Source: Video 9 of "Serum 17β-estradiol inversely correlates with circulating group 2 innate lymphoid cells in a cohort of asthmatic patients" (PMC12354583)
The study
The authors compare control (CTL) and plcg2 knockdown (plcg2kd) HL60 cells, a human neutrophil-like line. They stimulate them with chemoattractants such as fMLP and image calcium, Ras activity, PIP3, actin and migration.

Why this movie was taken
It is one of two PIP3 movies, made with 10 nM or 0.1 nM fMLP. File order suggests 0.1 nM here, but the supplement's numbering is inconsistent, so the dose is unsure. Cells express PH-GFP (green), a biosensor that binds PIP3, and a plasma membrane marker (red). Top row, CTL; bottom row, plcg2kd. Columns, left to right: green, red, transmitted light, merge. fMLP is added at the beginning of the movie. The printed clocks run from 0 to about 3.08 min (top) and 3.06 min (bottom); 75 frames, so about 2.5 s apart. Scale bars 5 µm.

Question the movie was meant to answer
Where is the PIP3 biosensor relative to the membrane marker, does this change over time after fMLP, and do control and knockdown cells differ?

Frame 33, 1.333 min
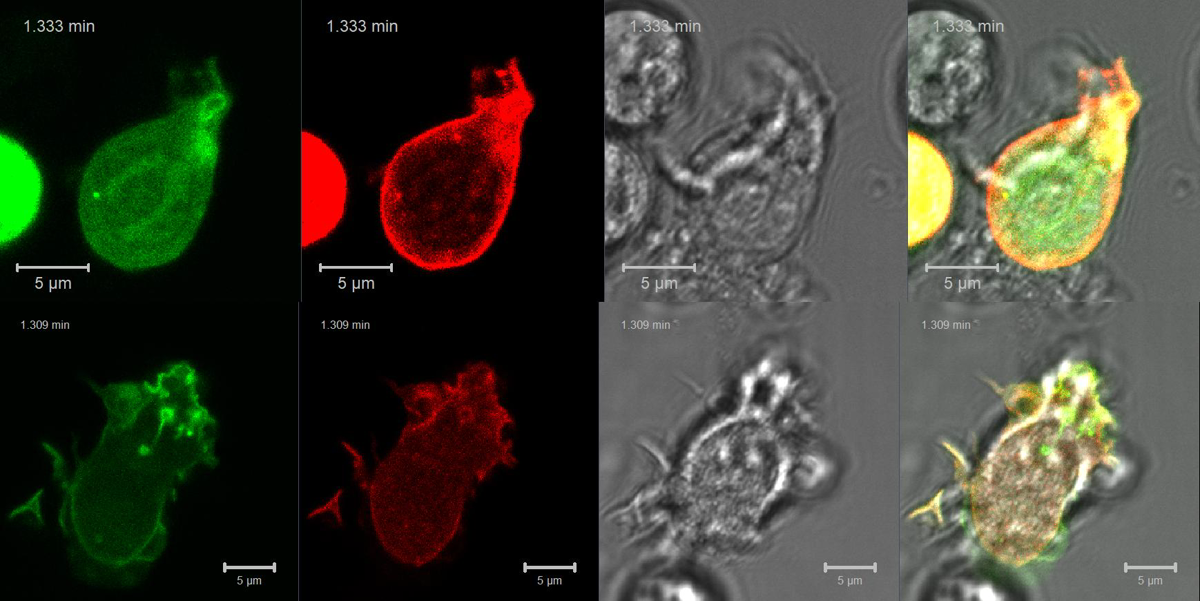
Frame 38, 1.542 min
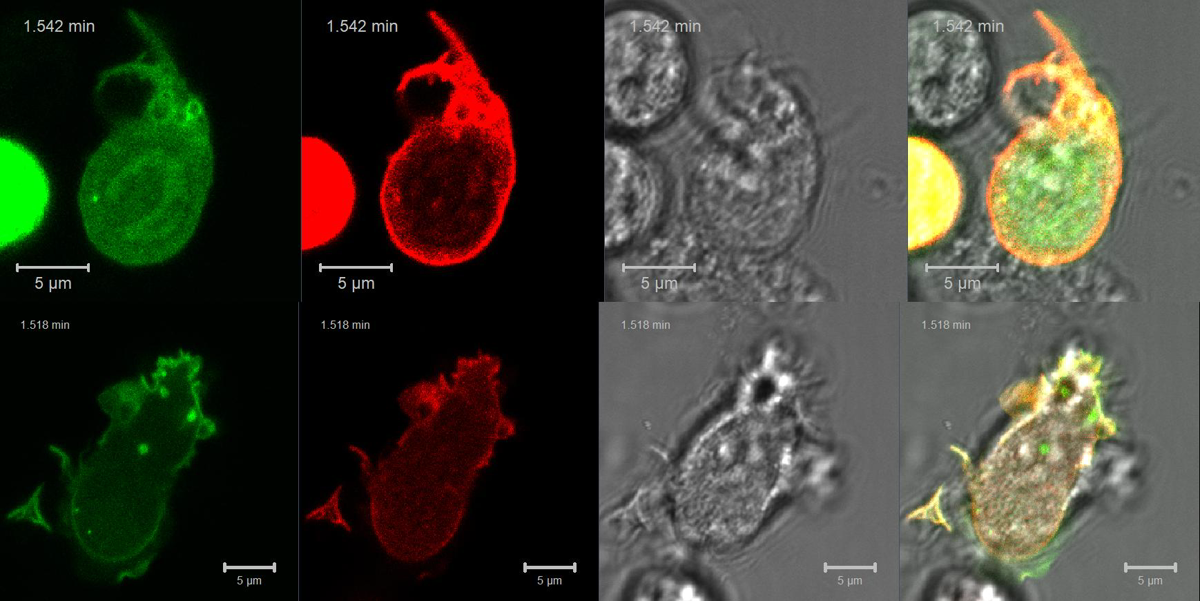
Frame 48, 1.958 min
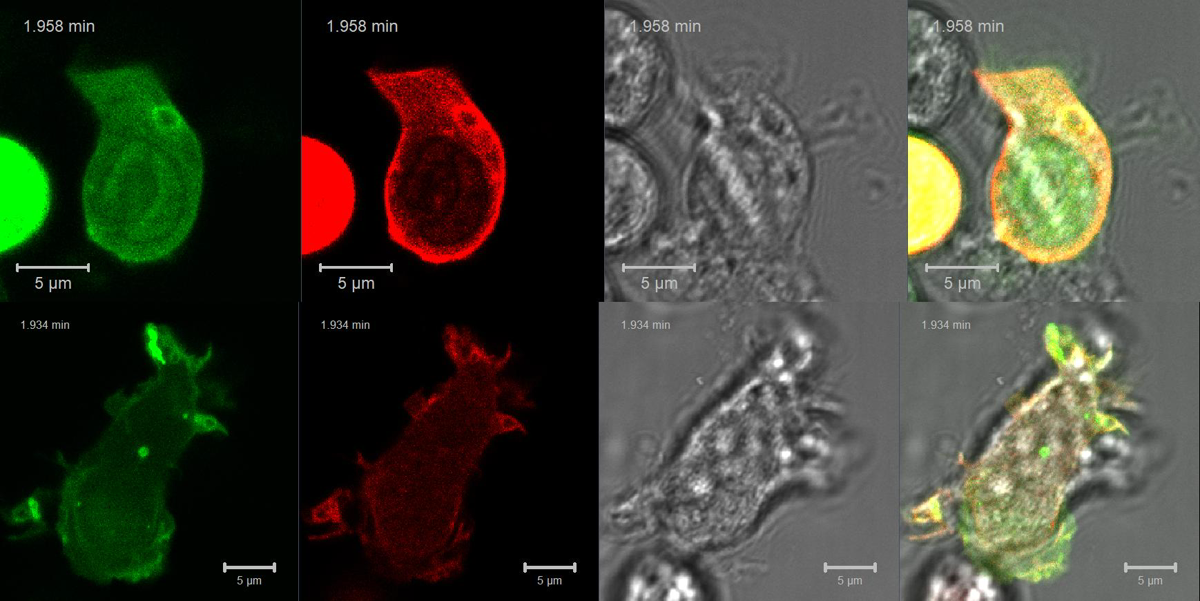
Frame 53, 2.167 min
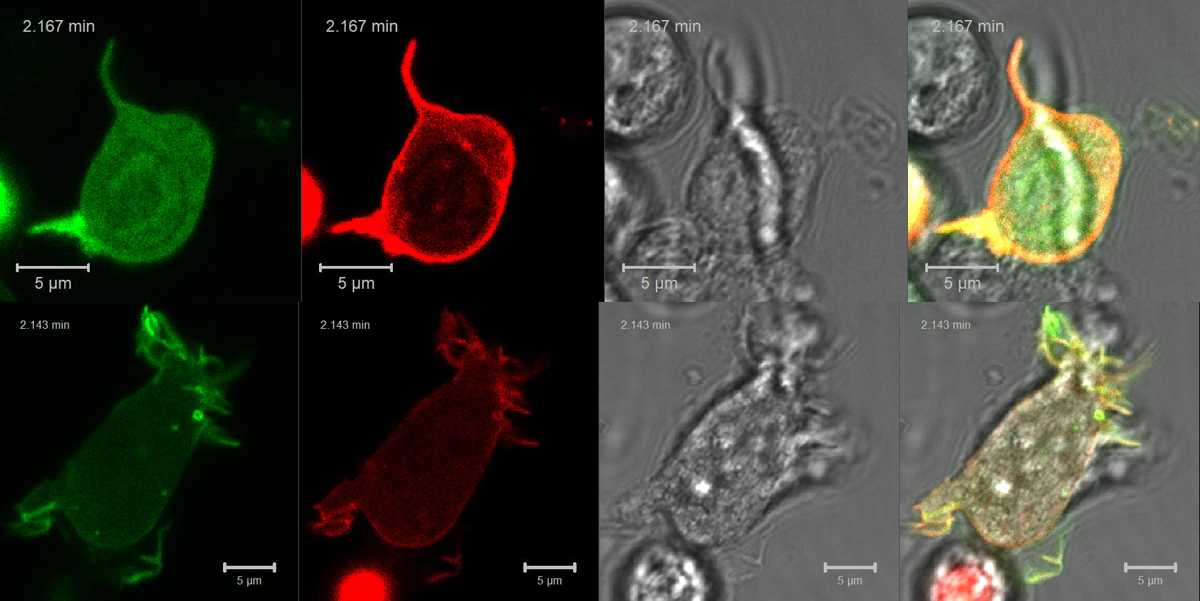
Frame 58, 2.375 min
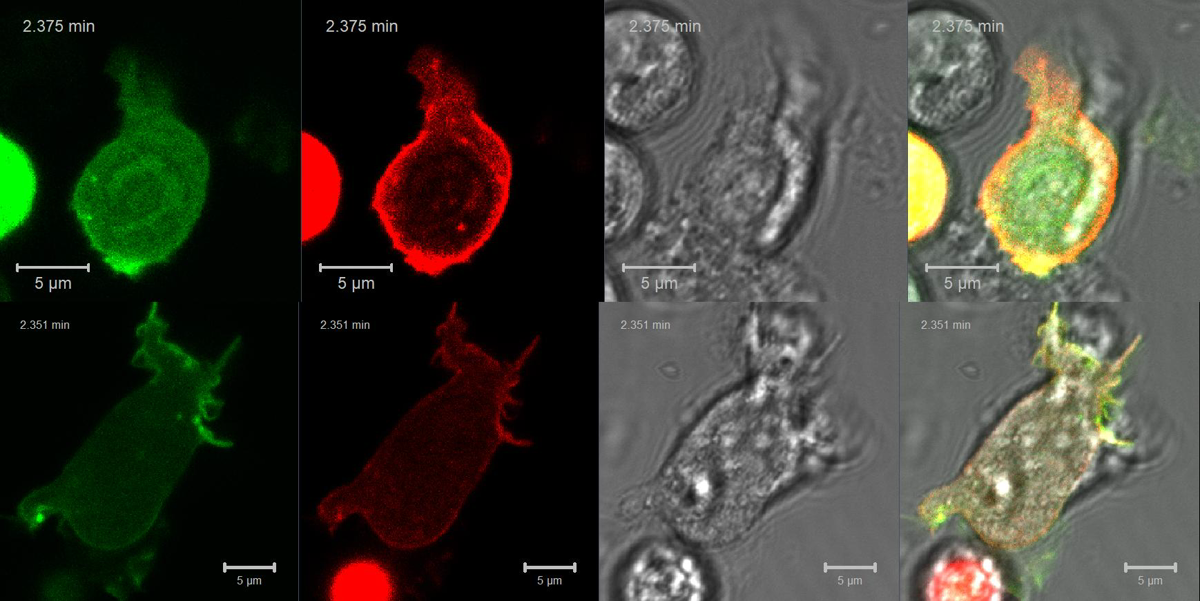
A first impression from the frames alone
Last ringed vacuole reaches the cell edge, rebrightens, flattens and vanishes. Seen: one of the two vacuoles remains at frame 47, lies against the cell edge by frame 48, and is flattened and brighter in both signals at frame 49. It is gone by about frame 52. Inference: the compartment may fuse back with the plasma membrane, as in regurgitation of an unsealed or recycled macropinosome. That differs from the inward maturation usually expected. Shrinkage or drift out of the section could look the same. The simultaneous rise in both signals fits membrane collapse better than new PIP3 alone.

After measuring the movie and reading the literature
A fluid-filled vacuole flattens against the cell edge
In one neutrophil-like control cell, a single fluid vacuole lying against the cell's edge narrowed to a slit and left the optical slice within about 10 seconds, but no opening to the outside was seen and one thin slice cannot tell whether it emptied, shrank or slid out of view.

What the claim needs is missing: no fluid tracer, z-stack or faster series exists here, and the indirect tests for fusion were negative. The wall shows no opening in the three resolved frames, 48-50, and the nearby cortex gains neither probe nor membrane marker. Flattening occurred in 1 of 4 measured ring endings.

The core observation is real. The control cell's ruffling neck makes several rings between frames 32 and 41; they carry PIP3 probe and membrane marker, and are probably macropinosomes. At frames 48-51 one lies against the upper right edge. Its minor axis goes 1.39, 1.38, 0.90, 0.46 um, and the minor-to-major ratio drops from 0.76 to 0.49 by frame 50. Wall spacing falls from 21 to 6.5 px while the outer wall stays next to the cell edge, and the ring score reaches background at frame 52. Bleaching and repeated frames are excluded.

Two parts of the description fail. Green on the wall is 165, 171, 163 and 156, within the range of earlier rings, and about half of the red wall is clipped, so there is no measurable rebrightening in both signals. The argument built on it goes too. And the edge vacuole is probably not the ring seen at frame 47. At that frame the right-hand vacuole is a filled bright patch, as when a slice grazes a cap, and transmitted light shows a vacuole there. The next ring is about 4.5 px from that patch, but 26 px from the left ring, which vanishes within one frame.

So movement in depth probably happened to this vacuole seconds earlier, and is the likeliest single ending (40%). A sealed vacuole losing volume comes next (30%), then emptying through the surface (25%). One-sided narrowing favours real flattening; the closed wall and lack of cortical gain count against emptying. I earlier used the missing bright cap at frame 52 against movement in depth, but the left ring and a Video8 ring also vanished without one, so it is withdrawn.

Other rings do not repeat the flattening: the Video8 knockdown ring stays at 0.86-0.91, and the knockdown ring in this movie at 0.84-0.94, as they shrink. No case was noticed in Video10 or Video11, which were only partly inspected.

The supplied paper id is unrelated. The true source, PMC12354650, discusses probe translocation only; Figure S2 is a bar chart, and its Figure 4 was unavailable. Collapse of unsealed macropinosomes and regurgitation are already described, though a recent neutrophil study did no live imaging. What remains is one ambiguous event in one cell.

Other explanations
1) Sealed vacuole loses volume, is squeezed flat or breaks up under the membrane, about 30%. For: closed wall at f48-50; shrinkage of macropinosomes is known; wall brightness stays near constant while the outline shrinks. Against: most area is lost in about 5 s; no bright remnants; the other two shrinking rings stay round.
2) Emptying back through the plasma membrane (the first reader's idea), about 25%. For: outer wall fixed beside the membrane while the inner wall advances; signal goes with the membrane. Against: no pore in 3 of 3 resolved frames; no cortical gain of either signal (weak, since spreading within 2.5 s could hide it); no rebrightening; no tracer.
3) Display artefact, about 5%: red saturation explains the apparent red brightening, not the flattening in green.
Fusion of the two vacuoles at f47-48 could precede any of these; it is compatible with the larger f49 outline, but re-entry of the right vacuole is simpler.

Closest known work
Nearest: PMC8355319 (opened at keyword passages): lattice light-sheet of macropinosomes with a membrane marker and AktPH; with PI3K inhibited even spherical structures fail to seal and collapse back into the surface. Same: the proposed outcome, followed with a PIP3 probe. Different: inhibitor-treated, 3D, not HL60; here the ring carries PIP3 probe and looks closed.
PMC6304743 (opened at keyword passages): review; large Ca2+ rises can cause macropinosomes to be regurgitated en masse; macropinosomes can fuse with each other. Not a single-vacuole neutrophil case.
PMC4179697 (opened at keyword passages): review; A431 macropinosomes regurgitate fluid through recycling.
PMC13406137 (opened at keyword passages): primary human neutrophil macropinocytosis by dextran and flow cytometry; states no live imaging was done.
PMC9203271 (abstract only): ion-driven macropinosome shrinkage, an ordinary rival.
Left as new: at most one single-slice example of a closed, probe-positive ring flattening at the edge of an HL60 cell.

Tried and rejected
Ring intensity as proof of membrane collapse: flat in green, saturated in red. Cortical gain after the loss: absent. Pore search in the outer wall: none at f48-50, f51 unresolved; a pore below the resolution or between frames would be missed. Missing bright cap at f52 as evidence against leaving the slice: I used this in my first version and withdraw it, because two other rings also vanish with no cap. Transmitted light: loses the vacuole at f50, before fluorescence does, so it cannot decide. Discarded: um values printed in checks (wrong scale) and cell areas at f51-52 (probable mask merging). Ring fits of a check with a score near the floor (Video8 f24-26) are background; knockdown f54-56 fits sit on external protrusions.

